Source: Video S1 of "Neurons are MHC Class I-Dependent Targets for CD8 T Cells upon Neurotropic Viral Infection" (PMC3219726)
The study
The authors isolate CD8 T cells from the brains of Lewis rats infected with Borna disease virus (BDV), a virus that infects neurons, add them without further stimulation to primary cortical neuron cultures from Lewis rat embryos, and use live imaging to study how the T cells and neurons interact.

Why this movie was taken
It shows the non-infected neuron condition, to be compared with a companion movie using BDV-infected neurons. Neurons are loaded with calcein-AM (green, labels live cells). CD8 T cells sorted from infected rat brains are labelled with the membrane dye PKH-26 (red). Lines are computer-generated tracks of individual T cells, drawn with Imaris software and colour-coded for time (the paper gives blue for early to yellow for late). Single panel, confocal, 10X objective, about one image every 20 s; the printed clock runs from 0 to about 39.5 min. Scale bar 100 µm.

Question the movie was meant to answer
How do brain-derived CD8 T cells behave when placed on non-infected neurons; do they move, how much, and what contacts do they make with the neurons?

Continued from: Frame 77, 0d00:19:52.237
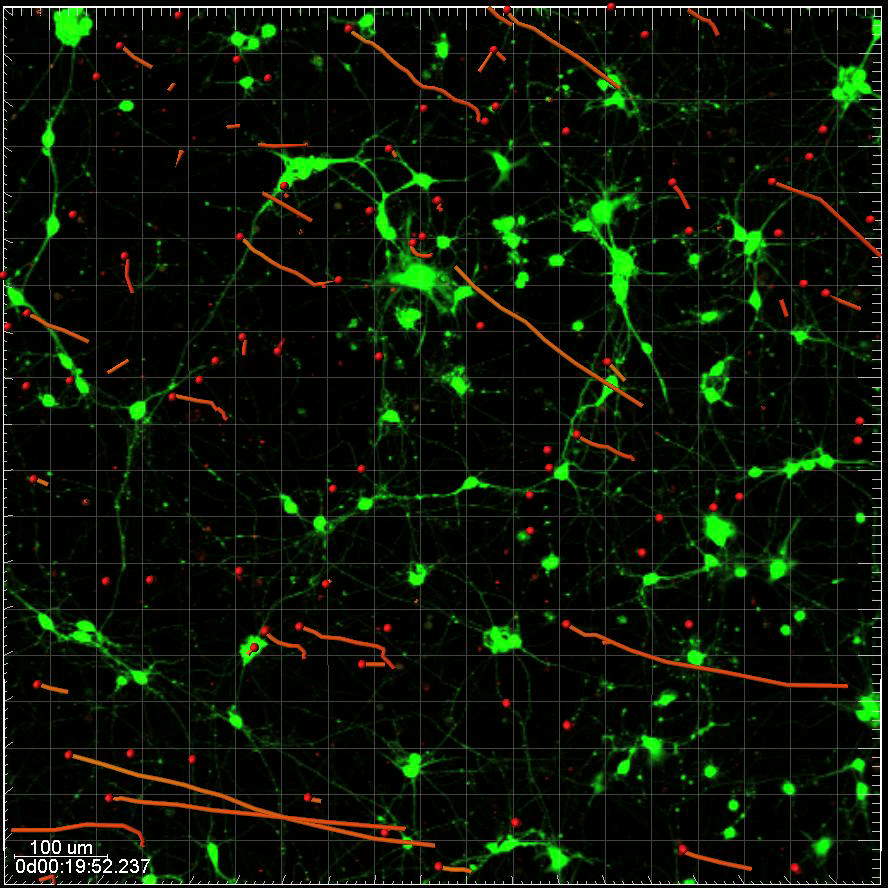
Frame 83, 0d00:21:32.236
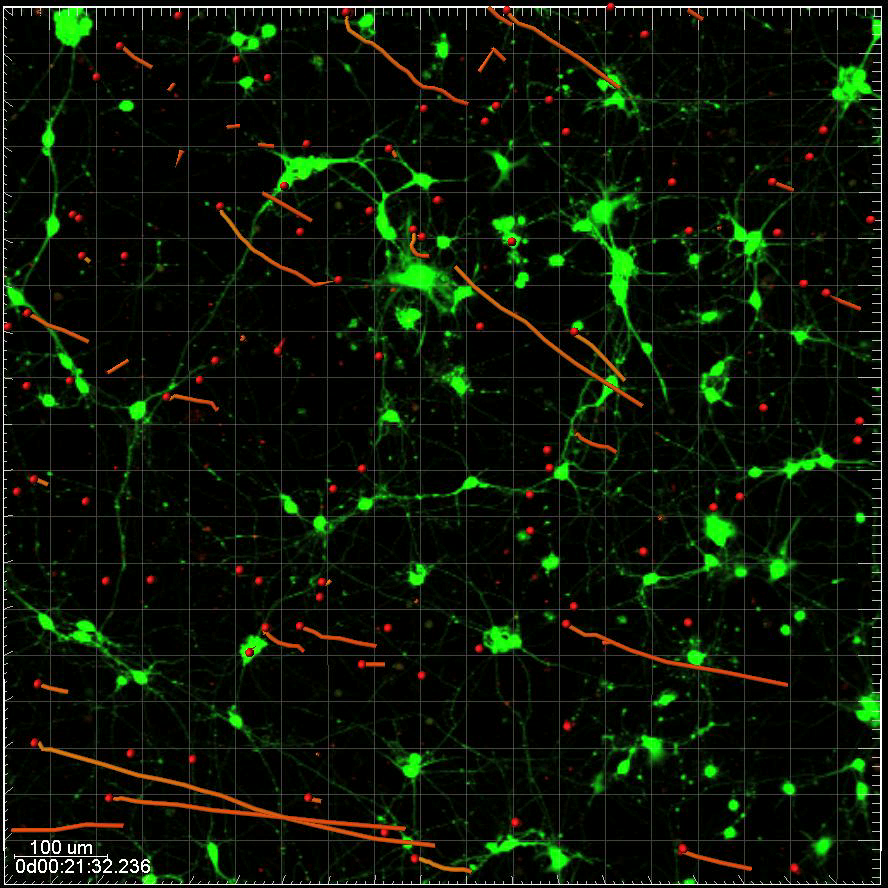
Adhesion now holds most of the CD8 T cells in place, and few still travel leftward and upward. The one near the two-bundle junction moves about 50 µm in all, but its steps shrink from roughly 25 to 10 µm and then almost nothing per 20 s, and it comes to rest beside a small rounded soma. The lower-left T cell covers about 37 µm in a minute, then stays put. Passive delivery followed by attachment still fits both better than targeted approach.

The T cell at the long neurite bundle keeps a fairly even pace of about 25 µm/min and moves away from the bundle while others stop. Crawling is possible, but faint bodies floating out of focus also drift left and upward at about that pace. The medium is therefore probably still moving, and this T cell may simply be unattached.

The T cell by the soma cluster has held for about ten minutes. The spot within the lower-left soma reappears at the same place, but the soma's own PKH-channel signal is raised there, so it remains weak evidence of contact. Another overlies a rounded soma only at the end. The neurons retain calcein and their processes.

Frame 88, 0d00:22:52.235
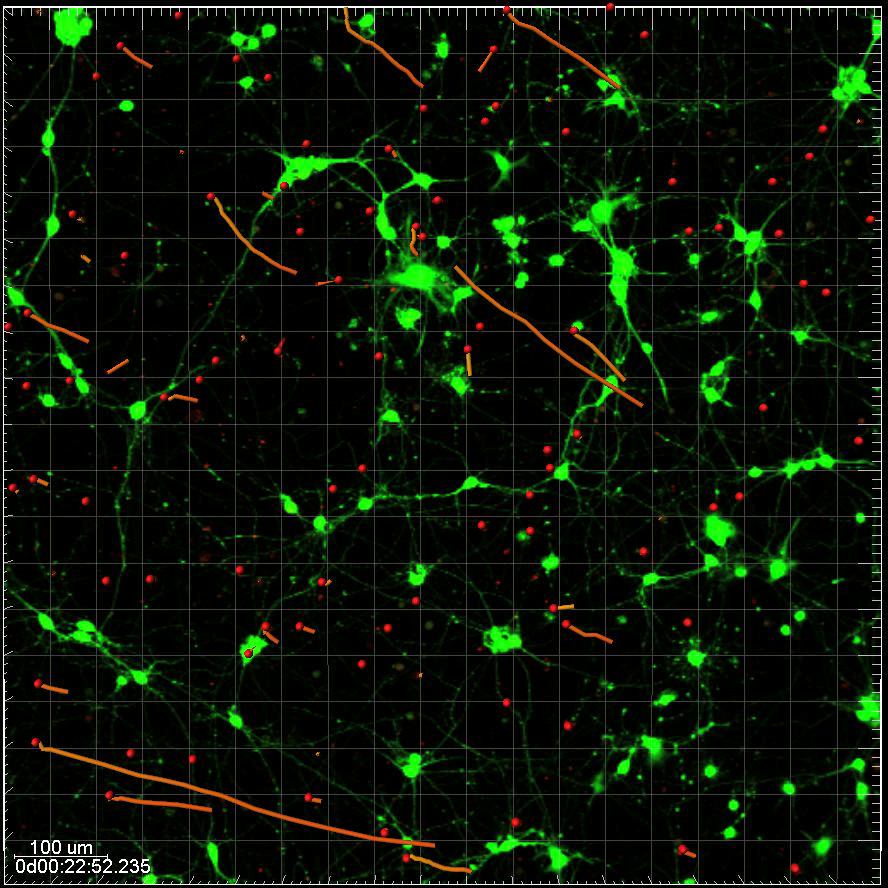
Most CD8 T cells now sit still, including those that travelled farthest in the lower left, yet the medium probably has not stopped: faint bodies floating out of focus still drift left and upward at roughly 20 µm/min. The stillness therefore points to adhesion strong enough to resist the flow. Little independent crawling shows among these attached T cells, so vigorous searching of uninfected neurons is not evident.

The slow mover beyond the long neurite bundle covers only about 15 µm more, along the same line as the floating bodies, and then halts for the last 40 seconds. Stopping with its neighbours weakens the crawling reading. Another T cell near the ring-like soma cluster shifts about 23 µm leftward between gaps in its tracking, then holds. At the very end a newly shown T cell below the large fringed cell jumps nearly 30 µm toward the top, the first sign of a change in direction.

The T cell beside the upper soma cluster has held for over eleven minutes, and the one at the edge of the lower-left soma stays. The spot overlying a rounded soma disappears within 20 s, so that contact is unsupported. The neurons retain calcein and their processes, with no visible sign of killing.

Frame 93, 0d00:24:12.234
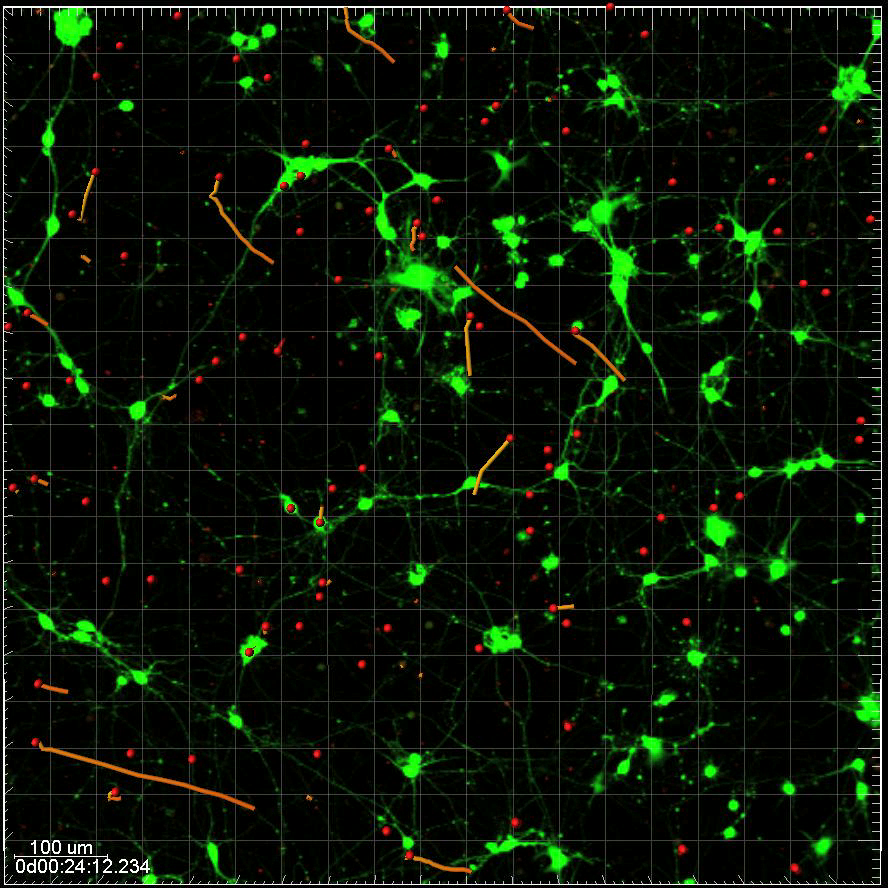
The flow has turned: loosely attached CD8 T cells are carried toward the top and slightly rightward, away from the earlier leftward line. One passes the soma in the middle of the neurite chain without stopping and covers about 70 µm in a minute, too fast for typical crawling. Others near the large fringed cell and left-hand neurite chain move about 30–40 µm. The slow mover beyond the long neurite bundle turns the same way and moves roughly 20 µm, so its earlier movement too was probably drift.

One T cell runs against this pattern, shifting about 15 µm down onto the second soma from the left end of the neurite chain. That could be active approach, but its tracking gap leaves linking error possible. A spot also appears centred within the left-end soma and stays for about a minute. No T cell was seen approaching it, and that soma's own PKH-channel signal had been rising evenly for many minutes, so this may not be a T cell at all.

The T cell at the upper soma cluster has held for about thirteen minutes, and most others stay put, probably by adhesion. The neurons retain calcein and their processes.

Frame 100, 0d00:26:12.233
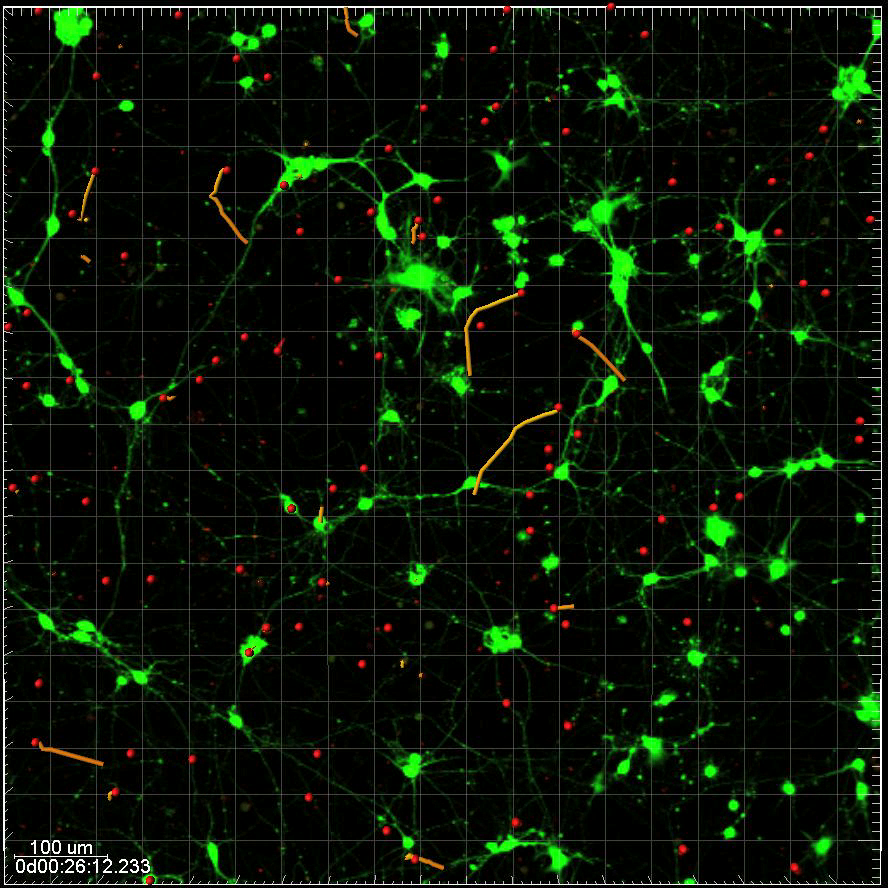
Adhesion keeps most CD8 T cells in place, while two loose ones turn from moving toward the top of the network to moving rightward. Both cover roughly 60 µm, but their timing differs. The one near the large fringed cell barely moves at first, then speeds up to over 20 µm in the last 20 s. The one above the neurite chain slows from about 10 to 3–4 µm per 20 s as it nears a neurite loop. Faint floating bodies turn rightward too, which supports flow, yet a uniform current alone should not speed one cell while slowing the other. Local flow, unequal attachment or some crawling by the slower cell could explain this.

The slow mover beyond the long bundle creeps only about 11 µm, also rightward and upward.

The spot within the left-end soma of the chain has stayed for three minutes at exactly the same place, but the soma's raised PKH-channel signal leaves doubt that it marks a T cell. The T cell over the next soma is no longer displayed, so that apparent approach remains unsupported as a lasting contact. One T cell still holds beside the upper soma cluster. The neurons retain calcein and their processes.

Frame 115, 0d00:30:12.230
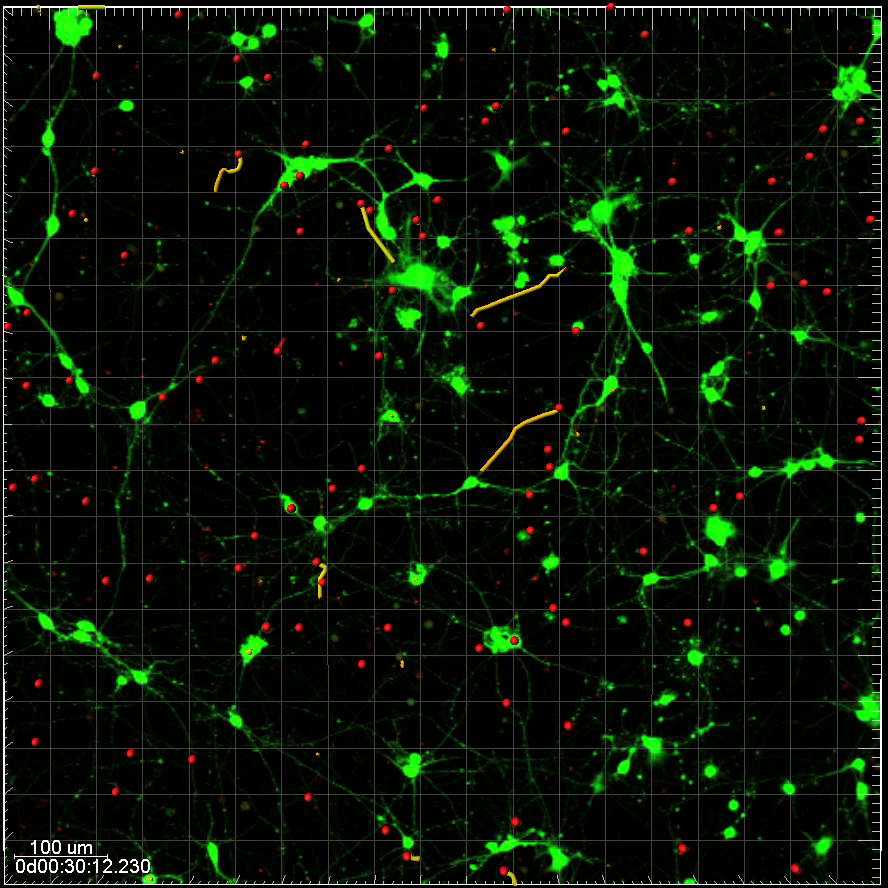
Most CD8 T cells are at rest, and adhesion is probably holding them. The T cell that had been speeding up beyond the large fringed cell covers another 36 µm in 40 s, then slows almost to a stop near a small rounded soma. The one at the neurite loop does not move again.

The slow mover by the long bundle creeps 1–5 µm per 20 s, turning right, then toward the top of the network, at under 10 µm/min. A second T cell, below the left part of the neurite chain, moves off similarly, winding upward in small steps of up to 7 µm. Their pace would suit crawling. However, both head broadly where the faint floating bodies are drifting, so slow dragging of weakly held cells explains them equally well. A T cell at the fringed cell's edge is displaced about 65 µm in the last 40 s, probably by fluid or a linking error.

Some T cells stay beside somata: about 19 minutes at the upper cluster and nine at the small soma near the two-bundle junction. Without BDV antigen, duration alone therefore cannot indicate viral recognition. The spot in the chain's left-end soma persists but still cannot be assigned to a T cell. The contacted neurons keep their calcein and processes.

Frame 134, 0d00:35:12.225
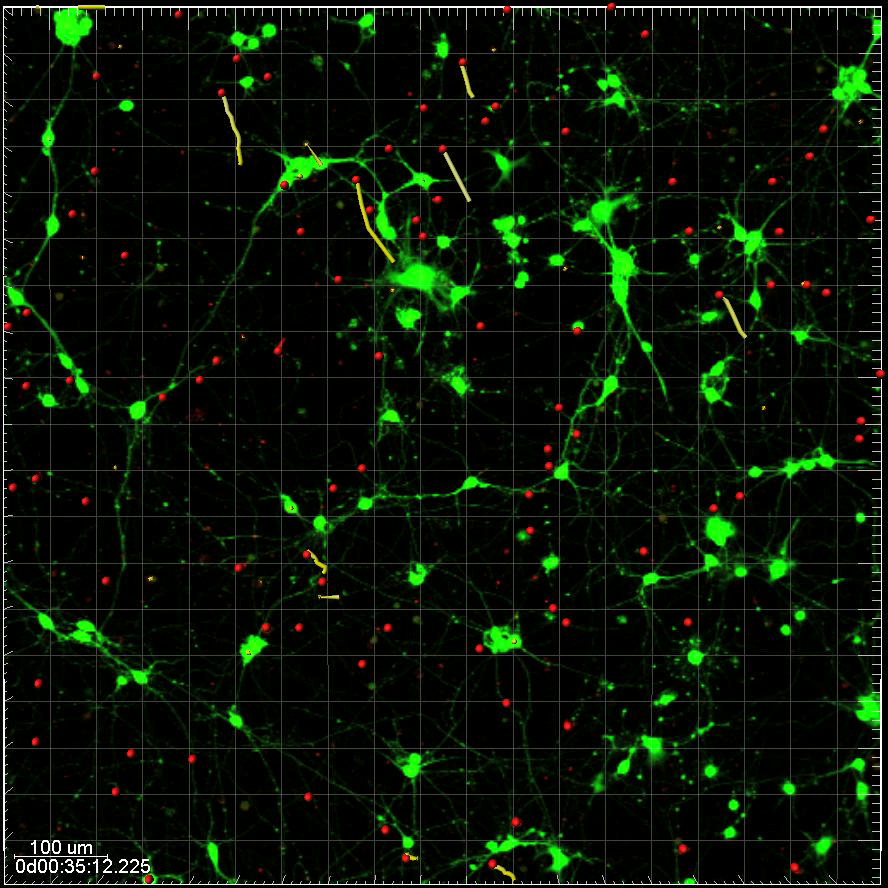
Most CD8 T cells stay in place, probably by adhesion, while the slow mover by the long bundle travels farther than before. It creeps for about a minute, then moves roughly 70 µm toward the top of the network, quickening from about 10 to nearly 20 µm/min. The gently winding path suits crawling. Its heading does not set it apart, though: three newly tracked T cells, far apart, move roughly 40–65 µm in a similar direction in brief, separate bursts, and the faint floating bodies drift upward and left as well, at about 20 µm/min. A weakly held cell dragged by the medium is therefore at least as likely. One of the three covers about 65 µm in the last 40 s, more likely displacement or a linking error than crawling. The second slow mover, below the neurite chain, winds on a little and then stops.

The T cell swept from the fringed cell's edge moves another 25 µm, then holds for over four minutes, making a linking error less likely there. The small-soma contact near the two-bundle junction reaches about 14 minutes, and a T cell still borders the upper cluster. The spot in the chain's left-end soma is no longer displayed, leaving no sign of a T cell leaving it. The neurons keep their calcein and processes.

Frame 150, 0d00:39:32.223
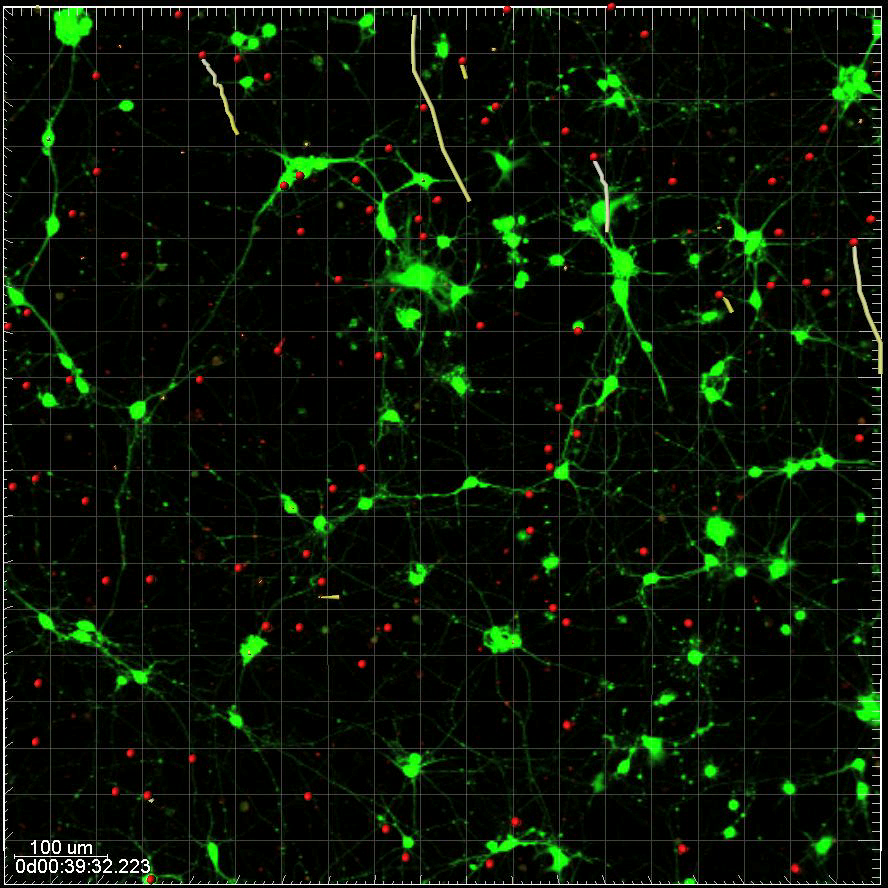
By the end, most CD8 T cells remain at rest, probably held by adhesion, while a few still move toward the top of the network at very different speeds. The fast T cell right of the large fringed cell continues over 110 µm in the first minute and then reaches the upper edge, so its earlier jump was probably fluid displacement, not a linking error. A right-edge T cell covers about 145 µm unevenly, then holds for two minutes.

A newly tracked T cell crosses a soma cluster without stopping, at roughly 30 µm/min and then slower. Crawling is possible, but it shares the others' direction. The slow mover by the long bundle winds on at about 10 µm/min. Its line is almost exactly that of the faint floating bodies, so active crawling remains unproven even for this cell.

The small-soma contact near the two-bundle junction reaches nearly 19 minutes, and the T cell at the upper cluster has been there for about 28. Without viral antigen, then, T cells can stay beside somata for long periods, while movement is sparse and mostly shared. The contacted neurons keep calcein and processes, so there is no visible killing within 40 minutes.

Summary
Brain-derived CD8 T cells landed on a living, uninfected neuronal network, and most ended up resting in place without visible harm to it. Retained calcein shows that the neurons kept intact membranes.

Five T cells were clear at 0 min, more than thirty by about 4 min, nearly 70 by 13 min and about 90 from 20 min on, probably through settling. Many stayed put, presumably by adhesion. Others were displaced, often together and in a shared direction: leftward near 7 min, rightward around 10–13 min, leftward and upward from 15 to 23 min, then mainly toward the top of the network from 24 min, with a rightward turn near 26 min. Faint out-of-focus bodies floating among them turned the same way each time, so moving medium acting on loosely attached cells explains most of the travel. As T cells accumulated and attached, movement became rare: about a quarter of 20-second steps exceeded 10 µm/min in the first five minutes, but only about 2% after 25 min. One T cell near the long neurite bundle wound slowly at about 10–20 µm/min, but its heading followed the drift throughout, so it is not a secure crawler. The longest-lasting T cell at a soma stayed about 28 minutes.

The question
This movie answers partly. CD8 T cells do move on uninfected neurons, and some are displaced by tens to hundreds of micrometres, but most are stationary at any moment. Parallel tracks at 18:12, and again near the end at 39:32, make much of the travel look passive; active motility is therefore uncertain. In mouse neuron cultures, CD8 T cells crawled at about 4–6 µm/min in random directions (PMC9960285), unlike the fast, aligned movement here.

Contacts vary. Moving T cells cross somata and neurites without stopping (18:12, 24:12), while others remain beside somata for many minutes (30:12, 39:32). Overlap at 10X cannot establish a synapse. Some spots centred inside somata appear without any approach while the soma's own PKH-channel signal rises, so they may not be T cells. No contacted neuron visibly loses calcein within 40 min. In the companion movie with infected neurons, T cells also mostly rest and shift in shared directions, so comparing the two requires subtracting drift first.

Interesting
1. Distant T cells change direction together, and so do floating bodies. Fluid flow is the likely cause (confident); a shared chemical gradient would not move passive particles. Inert beads or fixed T cells added to the same dish would measure passive transport; blocking actin would remove crawling.

2. Most stationary T cells lie in gaps, and they are no more common at somata than the area somata occupy would predict. Neighbours also differ in whether they are displaced. This could mean adhesion to the culture coating or to unlabelled or very thin processes, with attachment varying between cells (moderately confident about the pattern, unsure of the cause). Integrin blockade, controlled flow, and staining for neurites, glia and matrix would test this.

3. A few T cells stay beside somata for long periods without viral antigen. This may be adhesion, chance resting, or recognition of self-peptide on MHC class I (low confidence in recognition). Comparing dwell times with randomised positions, imaging T-cell calcium and synapse markers at higher magnification, and blocking MHC class I or integrins would separate these.

